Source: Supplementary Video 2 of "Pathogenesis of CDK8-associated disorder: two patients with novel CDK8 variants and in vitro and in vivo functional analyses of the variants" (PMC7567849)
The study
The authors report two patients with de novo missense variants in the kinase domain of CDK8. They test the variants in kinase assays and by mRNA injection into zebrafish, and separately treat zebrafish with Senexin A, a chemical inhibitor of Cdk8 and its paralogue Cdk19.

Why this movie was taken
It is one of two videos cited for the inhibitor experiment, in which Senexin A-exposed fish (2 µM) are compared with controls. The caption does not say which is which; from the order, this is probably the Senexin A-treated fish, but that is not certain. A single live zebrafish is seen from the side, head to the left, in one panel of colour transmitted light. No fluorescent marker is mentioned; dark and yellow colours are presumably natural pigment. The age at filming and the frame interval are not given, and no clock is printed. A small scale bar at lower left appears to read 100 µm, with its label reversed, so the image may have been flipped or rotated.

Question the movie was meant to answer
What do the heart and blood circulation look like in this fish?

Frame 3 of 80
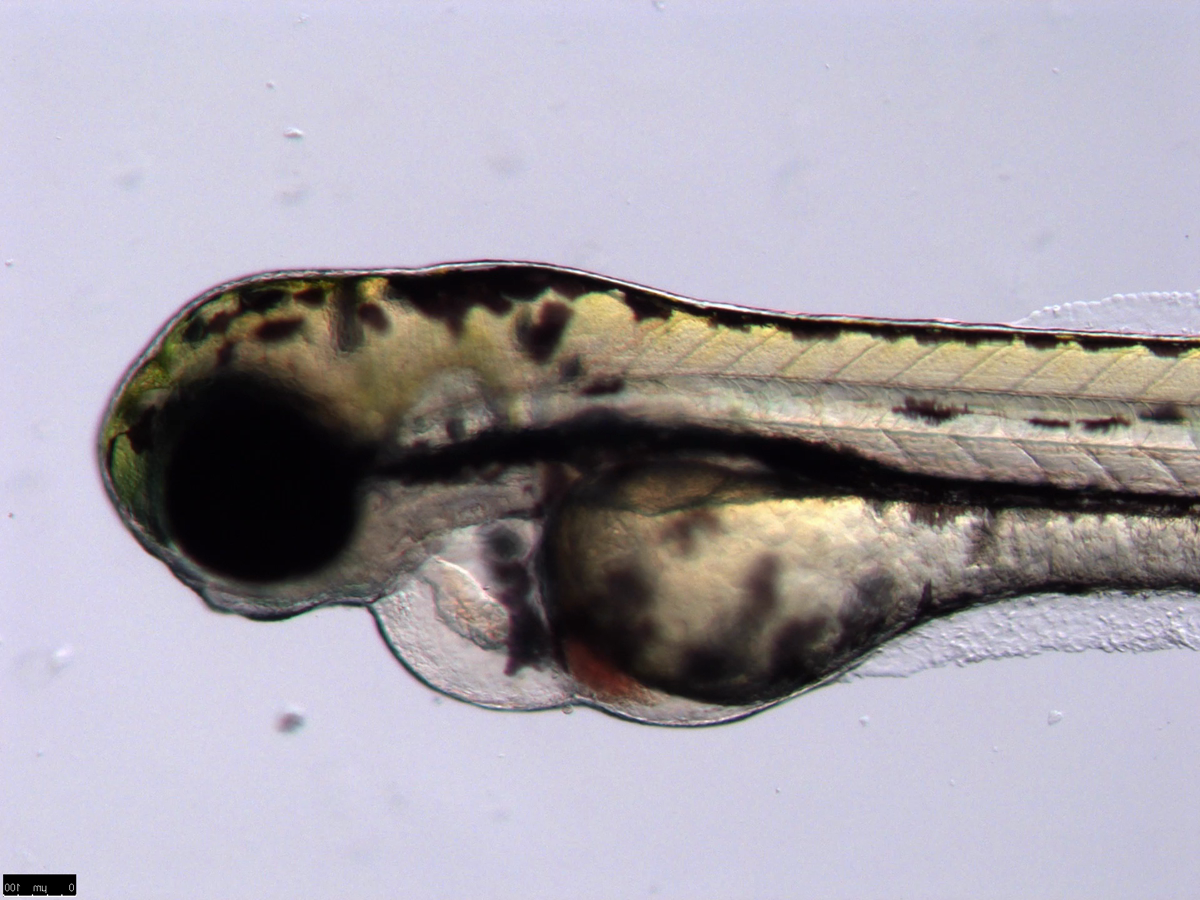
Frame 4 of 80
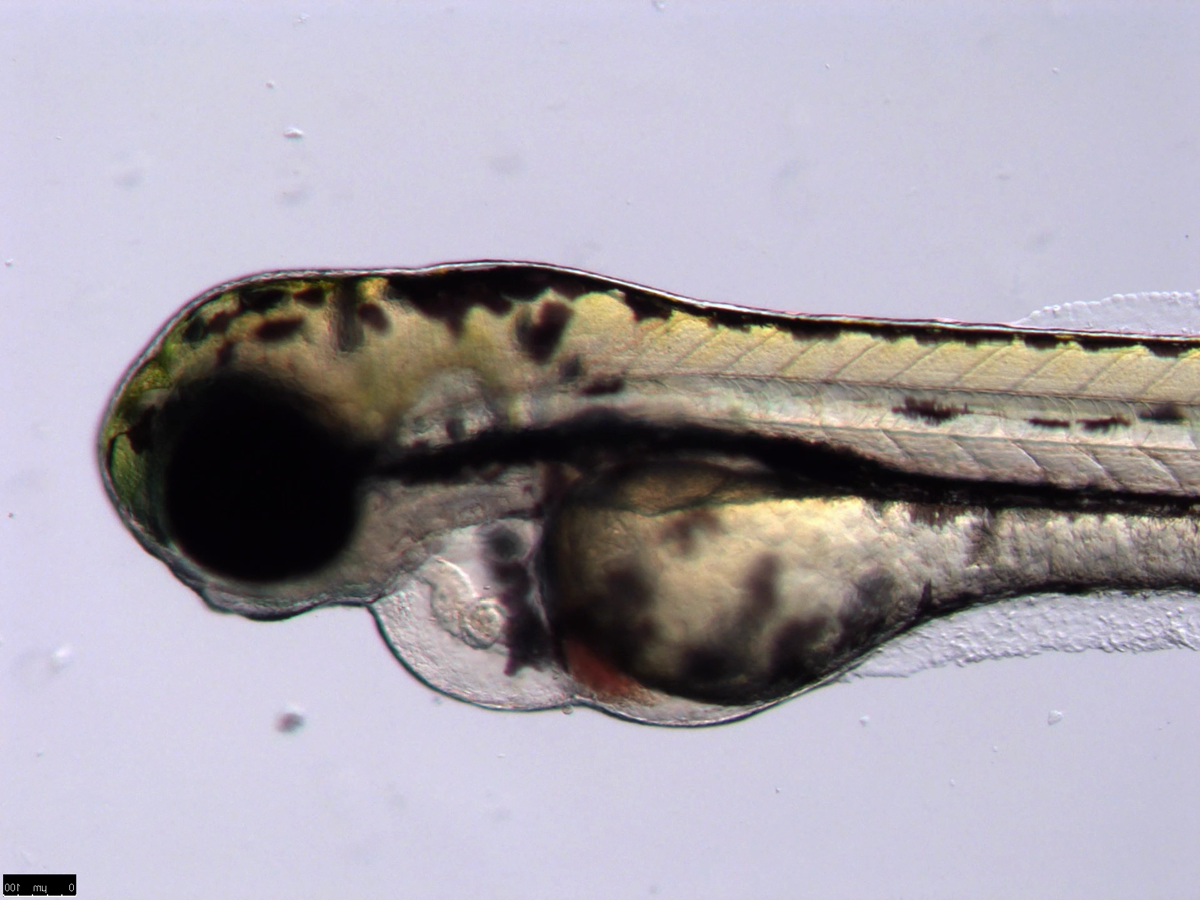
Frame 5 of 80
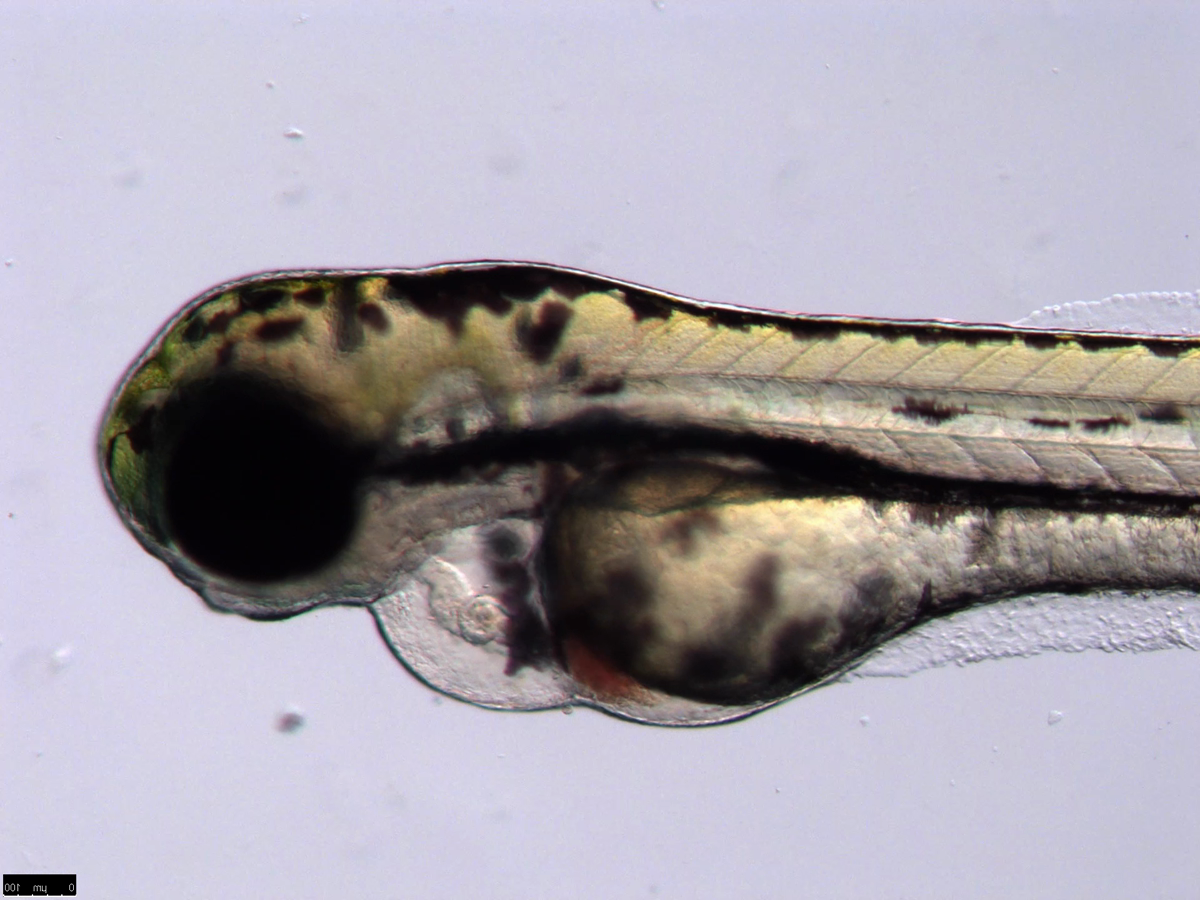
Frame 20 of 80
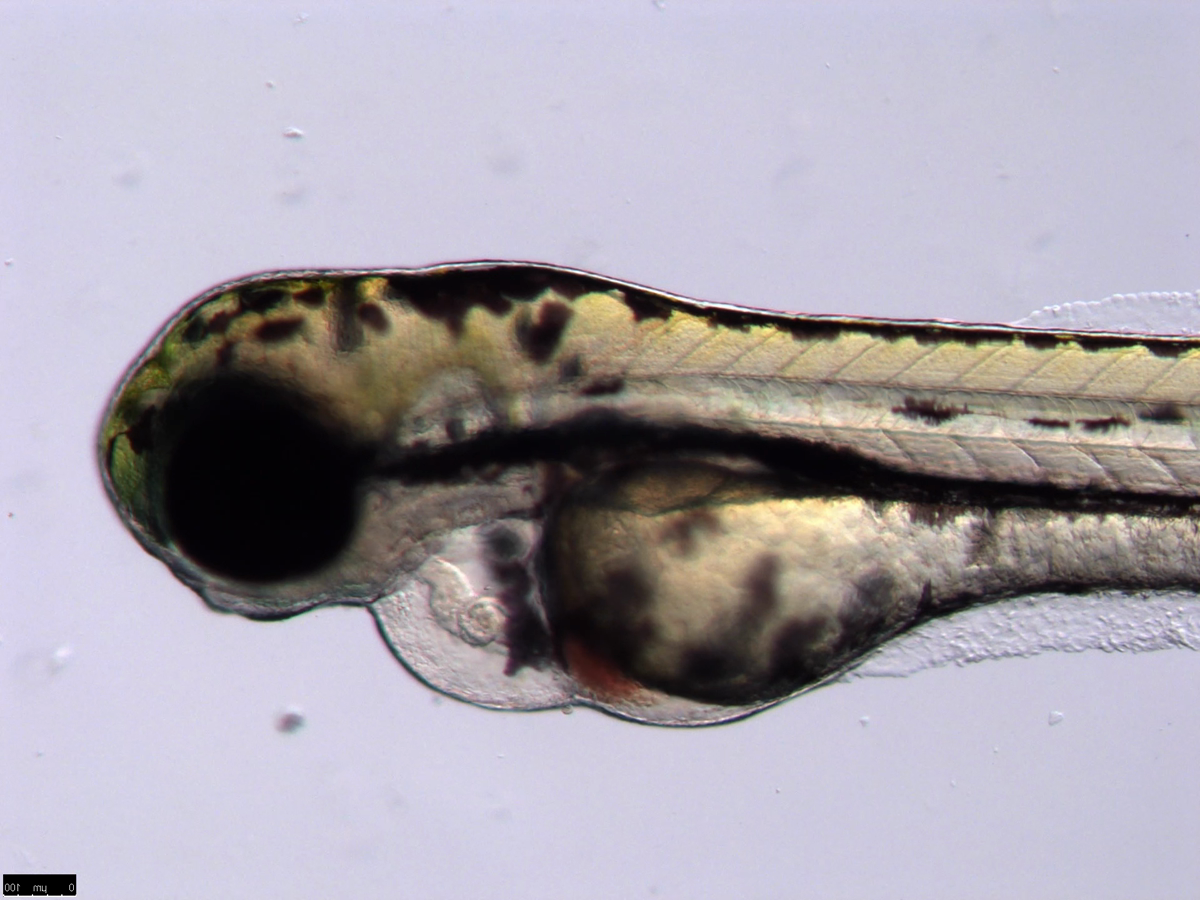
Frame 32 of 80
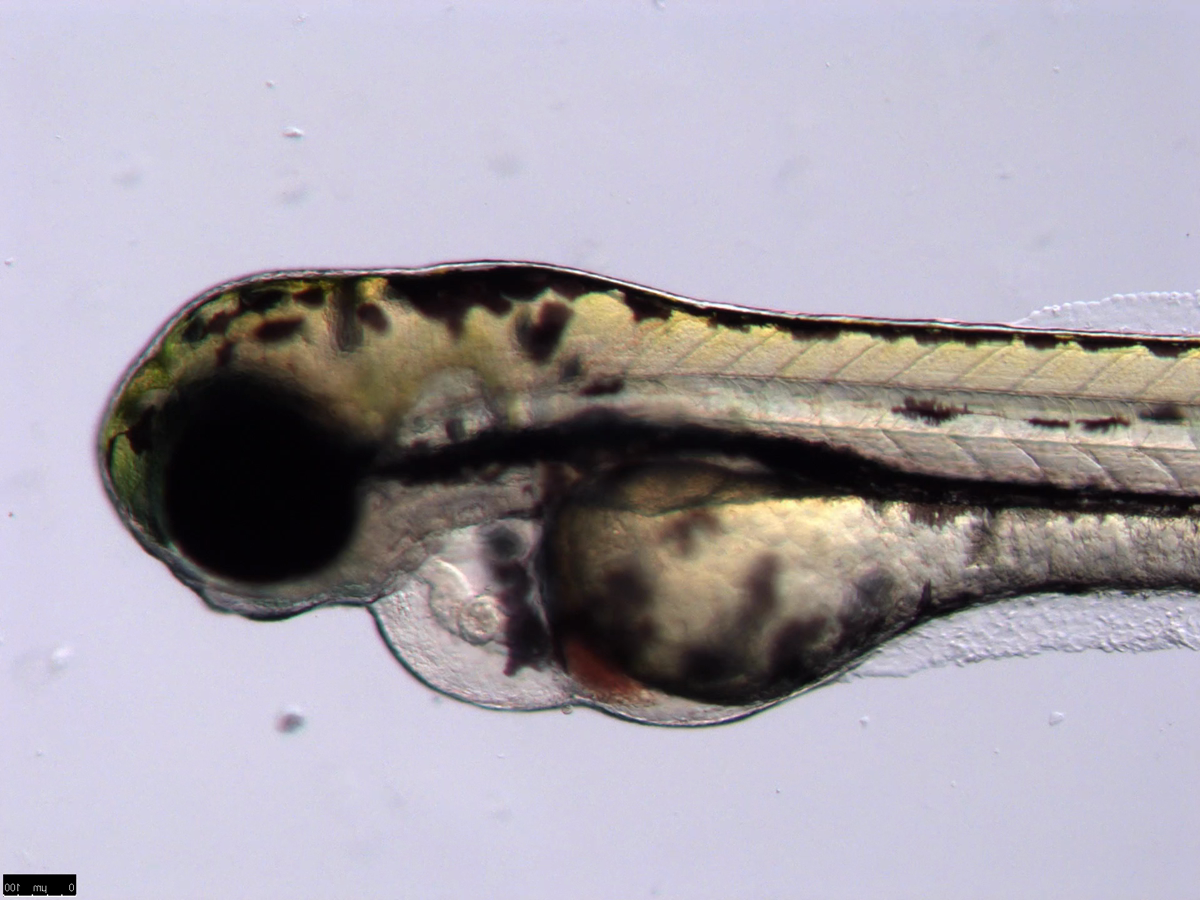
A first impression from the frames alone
The two short beat intervals are what a regular rhythm near 3.9 frames would give, so the movie samples the beat stroboscopically. The heart opens near frames 3, 7, 11, 15, 19, then 22, and so on to 62, then 65, ending at 77. The two three-frame intervals are about 43 frames apart, which is 11 beats. A steady pacemaker with a period slightly below four frames would give this pattern without arrhythmia (inference). Each beat is therefore sampled at a slightly earlier phase, and tint in the frame before opening looks strongest around the two slips. One detailed beat could be rebuilt by phase sorting, and beats 43 frames apart can be compared as near-matched pairs. Without the frame interval, a faster aliased rate is not excluded. An alias that reversed time order would probably show the outflow segment filling first, which is not what is seen.

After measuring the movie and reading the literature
Apparent early heartbeats are a slow-camera effect
In this movie of one drug-treated zebrafish, two heartbeats seem to come early, but the heart is beating almost steadily about once every 3.9 camera frames and the camera catches each beat at a slightly different moment.

No timestamps exist, so heart rate in seconds and camera evenness cannot be tested. Within that limit, the two apparently early beats in this 3-day-old, Senexin A-treated zebrafish (identity from the legend) are mainly a sampling artefact. The claim covers two movies, one fish each.

One period, 3.905 frames, fits the heart whatever number of harmonics is used. All 80 frames lie within 0.37 frame of a steady clock, and sorted by phase they form one smooth cycle. Each beat is therefore met about 0.1 frame earlier than the last, and a three-frame interval should appear every 10-11 beats. Frames 43 apart match nearly as well as neighbouring beats.

A truly early beat would be early everywhere. Instead, short intervals move with the pixel: 955 of 1,198 fall within one beat of where that pixel's own phase predicts, 80% against 25% for shuffled predictions, and no single beat is short in more than 161 of 582 traces. The 243 unpredicted ones, and 632 traces too untidy to use, show the limits of single-pixel timing.

Could early beats have been missed? Synthetic ones of 0.3, 0.5 and 0.9 frame produced a larger timing change than the real 0.13 frame in 30 of 30 runs each. At 0.2 frame the test is at its limit (29 of 30). The rhythm is not perfectly steady: 0.13 exceeds all 30 event-free runs, and a slow wander is shared by two halves of the heart (r 0.99). It could be the heart or the camera.

The control heart repeats every 4.26 frames, predicting five-frame intervals. Of 2,339 seen, 2,197 are at predicted places (94% against 56% shuffled). The effect therefore does not need the drug.

The time order is probably genuine: the round end reddens before the tube in 36 of 36 overlapping region choices, and a presumed vein runs headward in both fish. Backflow in a sick heart, or a much slower camera, remains possible. The tint remark is half right: frames 22, 26 and 69 share one phase, but 65 is weaker.

The paper reports abnormal 'beating' without intervals. Nearest in print, PMC7005164 advises faster filming for beat-to-beat intervals; this is an instance of that warning. If both films share a frame interval, this treated heart is 9% faster than this control, but one fish each proves nothing about the drug.

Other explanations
1) Premature beats of 0.3 frame or more: every simulation would have shown them (90 of 90 at 0.3, 0.5 and 0.9); about 1%.
2) Four-frame heart with two one-frame early beats: 3 of 3 simulations gave jumps of 0.54-0.69 and residual SD 0.26, against 0.13 and 0.15; under 1%.
3) One or two dropped frames: should shift nearly all traces at one beat; the maximum is 161 of 582; about 1%.
4) Small wander added to sampling: shown to exist. Windows of 16 frames run 3.84-3.98, control 4.20-4.30; split-half r 0.99 and 0.89. It modifies slip timing (drift-free 39 and 43 frame lags should be nearly equal, but are 16.2 and 11.8) without replacing sampling. Cause, heart or camera, unknown.
5) Time-reversing alias (0.744 beat per frame): against, round end reddens before tube in 36 of 36 region pairs, lag 0.24-0.26 cycle, bootstrap limits 0.20-0.31; presumed vein pattern moves headward in both fish, 17 and 22-26 px/frame. The 36 pairs overlap in one fish and assume normal inflow-to-outflow direction; backflow in a sick heart could mimic it. The control's redness map has too small an inflow patch to decide. About 8%.
6) Forward alias (1.256 beats per frame): flow order cannot exclude it; needs about 2 frames/s for a usual rate (inference); about 2%.

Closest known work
NEAREST: PMC7005164 (passages opened): fish heart rate at 13 frames/s is adequate, but higher frame rates are recommended for beat-to-beat intervals. Same: organism, bright field, the limitation. Differs: no demonstration of interval slips in the passages read. What is left as new is only that this published movie pair shows it; the principle is textbook.
PMC7720908 (opened): 3 dpf zebrafish heart, transmitted light; strobed imaging is subject to aliasing and its motion order cannot be trusted. Differs: optical remedy.
PMC10283270 (opened): retrospective synchronization at 200 frames/s; cites about 1% period variability. Differs: fast filming.
PMC9178357 (opened): frame-rate requirements for cilia.
PMC2664803 (opened): heartbeat regularity by video; control 2.165 Hz.
PMC8533103 (opened): rhythm from 60-200 frames/s.
PMC6912361 (opened): CDK8/19 inhibitors in zebrafish, Senexin B at 4 uM, cardiac edema scored; no beat intervals in passages read.

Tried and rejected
Control had to be registered first (about 18 px drift). Lag test repeated after detrending. Total redness was dominated by edge fringes, so its centroid was dropped for smoothed regions. Arterial displacement could not be tracked in either fish; correlation peaked at zero, so a circulation difference was not measured. A quadratic rate change improves leave-one-out R2 only from 0.874 to 0.882. My earlier argument that the largest timing change lies away from the slips is withdrawn: its frame depends on the number of components (68 or 51), and 68 is close to the second slip. Searches found no paper on this exact slip pattern; absence in six keyword searches is weak evidence.

